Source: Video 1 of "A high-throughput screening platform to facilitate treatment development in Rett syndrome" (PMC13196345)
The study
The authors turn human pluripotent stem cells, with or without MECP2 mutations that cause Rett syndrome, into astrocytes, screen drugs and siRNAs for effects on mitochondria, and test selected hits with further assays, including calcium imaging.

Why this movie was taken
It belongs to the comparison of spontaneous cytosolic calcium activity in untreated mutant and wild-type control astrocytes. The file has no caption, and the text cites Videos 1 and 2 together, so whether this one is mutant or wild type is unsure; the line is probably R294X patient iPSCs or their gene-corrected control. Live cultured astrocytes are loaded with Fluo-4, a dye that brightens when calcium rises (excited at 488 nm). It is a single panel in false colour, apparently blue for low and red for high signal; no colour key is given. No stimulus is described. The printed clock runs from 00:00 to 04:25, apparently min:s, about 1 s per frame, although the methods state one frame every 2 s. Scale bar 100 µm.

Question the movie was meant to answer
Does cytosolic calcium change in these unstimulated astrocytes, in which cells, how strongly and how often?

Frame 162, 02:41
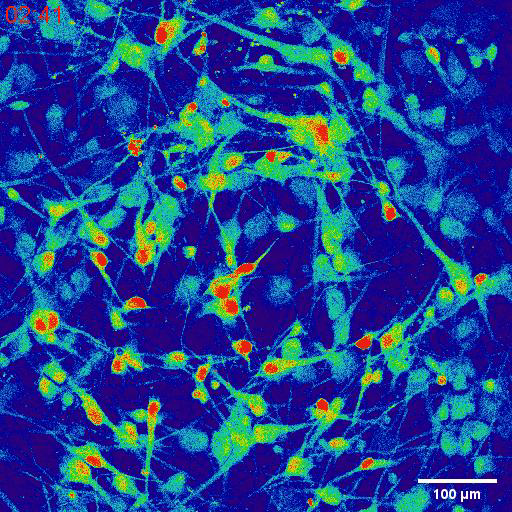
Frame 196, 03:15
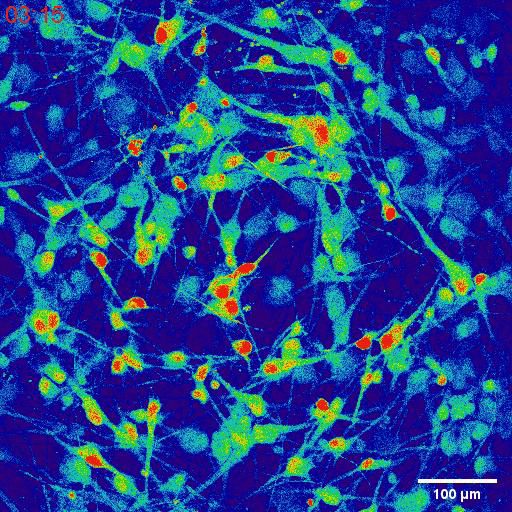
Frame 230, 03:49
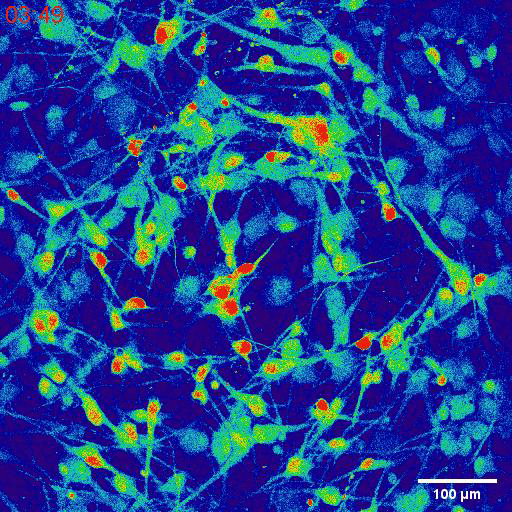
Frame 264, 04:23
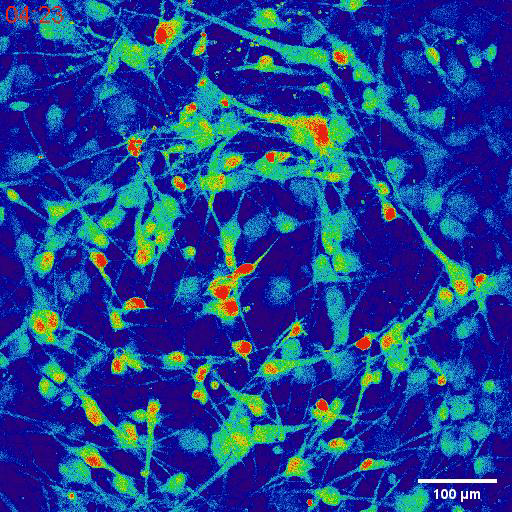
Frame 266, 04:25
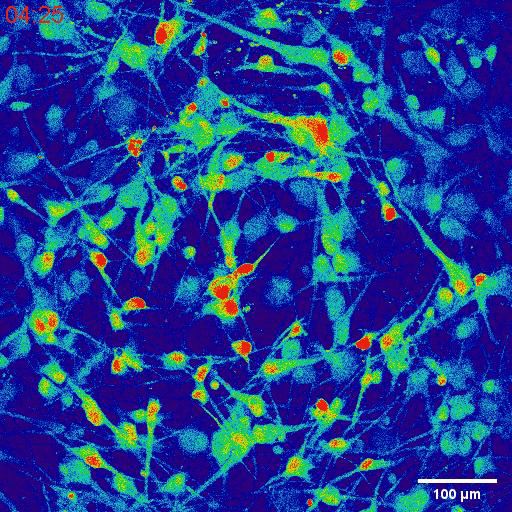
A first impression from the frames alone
Slow two-way calcium wave starts mid-process, covers about 300 µm, and probably refires from the same stretch 53 s later. Seen: the signal appears mid-process at about 03:00, runs outward both ways until 03:08 at roughly 17-25 µm/s by the printed clock, and brightens most in the beads. A shorter run along the same route starts at 03:53, and somata along the path show no large response. Established: conducted action potentials are orders of magnitude faster, while regenerative store release travels at tens of µm/s. Inference: the process contains a local site of high release excitability that acts without a soma. If the process is a neurite, a slow store-driven wave in it would be more unusual than one in an astrocyte process.

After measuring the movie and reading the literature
Calcium waves start mid-fibre and spread outward
In one culture of human astrocytes, a calcium signal twice started at almost the same point part-way along one very thin fibre and crept outward over roughly 200 to 350 micrometres, clearly in both directions the first time; what drives it, and what kind of cell the fibre belongs to, was not tested.

Three things are untested. No drug or stain exists for this field, so what drives the signal and which cell owns the fibre cannot be settled. The cell body at the right end was missed by my measurement, and the event maps show it brightening faintly during the first wave, starting before the wave arrived. And the automatic search for similar waves elsewhere failed its own positive control, so repetition in other movies is not established.

What is seen concerns one very thin, beaded fibre in one movie. In 2 of 2 events at the named stretch, calcium rises part-way along the fibre, beside its crossing with a column of cells. The first, at 03:00, runs out at about 22 µm per frame to the left and 17 to the right, over about 350 µm in all. The second, 53 frames later, starts within 15-30 µm of the first, runs right at about 24 µm per frame, weakens and dies after about 190 µm in total; its left arm is visible but has no significant speed. The brightness profiles match at zero shift (r = 0.62), so this is very probably one fibre. An earlier event at frames 37-46 lit the upper-left part of the same fibre outward from a place about 200 µm away.

The travel is not perfectly even. On the right arm of the first event the front pauses for about three frames and then lights some 50 µm almost at once, which could be a second start. Linear onset fits better than a diffusion-like one in three of four arms, but modestly, and worse in the fourth.

A wave renewed by internal calcium stores explains the ordered, seconds-long spread best, at 17-24 µm/s by the printed clock or half that if frames are 2 s apart, as the Methods state. This is inference, supported indirectly by the same laboratory's finding that spontaneous activity in such astrocytes survives removal of external calcium (PMC5902163). Cultures were selected for more than 90% GFAP-positive cells, but a stray neurite would look alike. A trigger at the crossing also remains possible, although the sampled column cell did not rise.

The paper counts how often and how strongly cells flicker; Figure 8, its text and the supplement passages read do not describe propagation. The nearest opened work shows calcium travelling along long human astrocyte processes after ATP (PMC12250119). What remains new is one measured, spontaneous example that starts mid-fibre and repeats: a new case of a known kind.

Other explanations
1) Neurite of a contaminating neuron or neuroblast with a slow store wave (~0.25). For: very thin, beaded, hundreds of µm long. Against: GFAP criterion. No stain; not excludable.
2) Trigger from outside, where the fibre crosses the cell column at (330,204) (~0.3, compatible with the main explanation). For: both starts lie at or beside it. Against: the sampled column cell did not rise; release without a calcium rise would be missed.
3) Shared input or a cell-wide event involving the right soma (~0.15). For: that soma brightens faintly in the event-1 maps before the wave arrives. Against: fibre onset is latest at that end. The soma was not measured.
4) Out-of-focus branch feeding the apparent start (~0.15). No arrival seen in frames 176-180 or 231-233; single plane.
5) Two overlapping fibres (~0.05). Against: same centreline, profile r=0.62 at zero shift.
6) Conducted action potential as the direct cause: against, onset takes ~8 frames; slow calcium entry after it is not excluded.
7) Diffusion from a point (~0.03). Against: bright signal far out, ordered onset; but see the modest fit differences above.
8) Focus, drift, display or repeat artefact (~0.01). Against: shifted paths silent; no duplicated consecutive frames.

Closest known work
Nearest opened for behaviour: PMC12250119 (passages). Same: calcium signal propagates along long human stem-cell-derived astrocyte processes. Differs: ATP- or movement-associated, in chimeric mouse cortex; no mid-process two-way start in the passages read.
Nearest opened for preparation: PMC5902163 (passages). Same laboratory, iPSC astrocytes, process activity counted apart from somata, activity in calcium-free medium. Differs: rates and amplitudes, no direction, speed or start site in the passages read.
PMC3342170 (passages): activity along neuronal processes in human NT2 cultures; astrocyte cell-to-cell waves ~5.6 µm/s. Differs: network activity and stimulated intercellular waves.
Not opened, listing only: PMC6726244, PMC7957061, PMC6045568, PMC11089000. Tried, unavailable: PMC4771444, recalled as two-way radial glial calcium transients. Waves from discrete loci in single cultured astrocytes are recalled from memory, not checked.
Left as new: one spontaneous, measured example of repeated mid-fibre starts in this preparation.

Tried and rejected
Not supported: simultaneous onset along the whole fibre, two overlapping fibres, duplicated frames, parallel-path noise. Withdrawn: 'no soma responded' (4 of 7 ROIs were off bright cells, one missed its target soma); 'near-constant speed' and 'undiminished brightness'; 'the behaviour is probably not peculiar to this fibre' (survey failed its positive control, is biased to interior starts by a free apex, and gives impossible speeds of hundreds of µm/frame). No significant leftward speed for event 2. Genotype comparison abandoned: files unlabelled, densities differ. The right-soma trace could not be run because the call limit was reached.

